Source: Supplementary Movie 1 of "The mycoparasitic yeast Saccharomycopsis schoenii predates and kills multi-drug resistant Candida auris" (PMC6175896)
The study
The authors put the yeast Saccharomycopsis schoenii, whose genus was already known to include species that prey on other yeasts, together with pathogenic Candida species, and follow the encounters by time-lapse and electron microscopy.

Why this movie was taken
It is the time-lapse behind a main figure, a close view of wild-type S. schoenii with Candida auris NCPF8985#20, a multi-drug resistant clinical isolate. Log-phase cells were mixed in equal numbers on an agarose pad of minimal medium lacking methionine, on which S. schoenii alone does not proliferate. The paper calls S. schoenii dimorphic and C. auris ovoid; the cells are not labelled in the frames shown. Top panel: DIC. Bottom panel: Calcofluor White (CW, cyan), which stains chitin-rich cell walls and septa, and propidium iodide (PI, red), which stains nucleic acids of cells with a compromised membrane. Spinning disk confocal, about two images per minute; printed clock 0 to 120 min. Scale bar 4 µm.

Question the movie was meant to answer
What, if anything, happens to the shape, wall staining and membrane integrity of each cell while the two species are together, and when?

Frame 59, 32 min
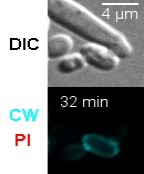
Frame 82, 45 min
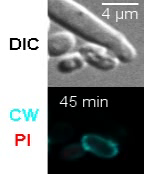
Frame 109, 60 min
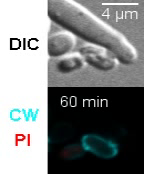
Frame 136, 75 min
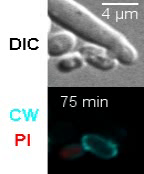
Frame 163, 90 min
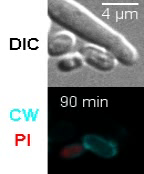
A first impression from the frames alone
The untouched partner gains strong propidium iodide, while the attacked cell stays at trace level for two hours. Seen: propidium iodide first becomes measurable in the smaller cell at about 30-32 min and fills it by 120 min. The cell touched by the long cell collapses first yet never shows more than a trace, highest near 50-57 min. Inference: the attacked cell may have lost its nucleic acids (drained, digested or taken up), its breach may be plugged, or its nucleic acids may be inaccessible. A negative dye test would then miss the cell that was actually attacked. Lethal damage may reach the partner through an open bud neck. Known from other work: killing a connected daughter is reported for S. schoenii on S. cerevisiae (PMC11392346); the difference in dye between the two cells is the less explained part.

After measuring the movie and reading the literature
Attacked yeast stays unstained; its daughter stains red
In one filmed pair, a Candida auris cell pierced by a predatory yeast collapsed but barely took up a death dye, while its attached daughter shrank with it and slowly filled with dye; the paper's own figure legend already says this.

The observation is real in the one pair filmed, and the source paper already states it. In Movie 1 the long predator touches the larger ovoid C. auris cell, which collapses in DIC at about 20-21 min. The smaller attached cell, which the paper calls its daughter, is no healthy bystander: its interior changes early and its outline shrinks by about 30% between about 19 and 24 min. Its propidium iodide leaves baseline at about 30 min and climbs to the end without levelling. The attacked cell shows only a faint interior signal, peaking at 50-54 min near four grey levels and falling to about one, some 66 times below its partner. That trace exceeds background and an unattacked neighbour, but in a clipped, compressed video its absolute value means little.

Movie 2 speaks against making this a rule. Three of three attacked C. auris cells become dye-positive as compact spots from about 57-68 min, and none of four unattacked cells does. Two of the three spots then vanish almost completely, in place, without spreading, while focus measures and wall brightness stay steady; the third persists undiminished. I had first read the third as fading, but that was a one-pixel shift out of a small measuring disc. Persistence of one spot argues against uniform bleaching, and also against inevitable loss of the dye's target. Movie 3 has no dye.

My best explanation, at about 45%, is that the pegged mother is emptied or digested while the connected daughter loses integrity but keeps stainable nucleic acid. Seen: linked collapse in one pair and unequal dye. Untested: an open neck, nucleic acid loss, and whether the mother's nucleus lay outside the imaged plane. Later work on S. cerevisiae prey reports that killing mothers also kills connected daughters (PMC11392346) and that prey lose histone-GFP as they shrink (PMC6508603).

Fig 1a uses this very pair, and its legend says the attacked cell was not stained whereas its daughter accumulated PI between 75 and 120 min. The text says many killed prey were not stained, only flattened or shrunken, and dead prey were scored by shape and/or stain (the supplementary image itself could not be opened). Both the finding and its practical warning are therefore published. What remains is small: an earlier daughter onset, a faint transient in the mother, and two fading spots. Only the fading might merit z-stacks and a histone marker. Novelty is low.

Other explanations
1. The attacked nucleus lies outside the confocal plane (about 25%). For: one displayed plane; Movie 2 spots are small enough to miss. Against: wall sharp throughout, weak interior signal in plane, and the partner shows diffuse whole-cell stain that the mother lacks. In Movie 2 field focus is steady, but a nucleus moving in z inside a husk is not excluded. 
2. The peg seals the breach, so little dye enters (about 20%). For: stain is late in Movie 2 and the third spot persists. Against: it does not predict the fall after 50 min. 
3. Independent death or an unseen attack on the partner (under 5%). Against: collapse synchronous with the mother; no predator contact seen. 
4. Photobleaching. Against: within one field the right spot persists while two vanish, and the Movie 1 partner keeps rising. 
5. Display clipping or codec. It can hide weak PI in the mother; it cannot make the roughly 66-fold contrast.

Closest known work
Nearest: PMC6175896 (source, opened), same cells and same contrast, plus the general statement that many killed prey are PI-negative. 
PMC11392346 (opened, keyword passages): S. schoenii on S. cerevisiae; killing mothers also killed connected daughters, both losing nuclear histone-GFP. Same linked death; different prey, no PI contrast in the passages read. 
PMC6508603 (opened, keyword passages): prey vacuolarize, shrink and lose H4-GFP; no match for propidium. 
PMC13608737 and PMC12857228 (keyword search only): no match for propidium or daughter. 
Searches on death through the bud neck and PI false negatives found nothing closer. Left as new: only the fading of dye in 2 of 3 attacked cells and the earlier daughter onset.

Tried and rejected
My earlier statement that the third Movie 2 spot loses a third was wrong: it came from a small fixed disc while the spot shifted about 1 px; a wider window shows no fade, peak pixel 235 at the end, close to display saturation (a check correcting). A cyan-threshold area of the attacked cell did not follow the collapse seen in DIC and was not used. The first Movie 2 spot search was captured by arrowheads and bright wall, and was replaced. Partner axial profile: slightly higher toward the neck at onset, then brighter distally; too noisy to tell a route of entry. Movie 3 crops: attachment could not be scored reliably, no count claimed.

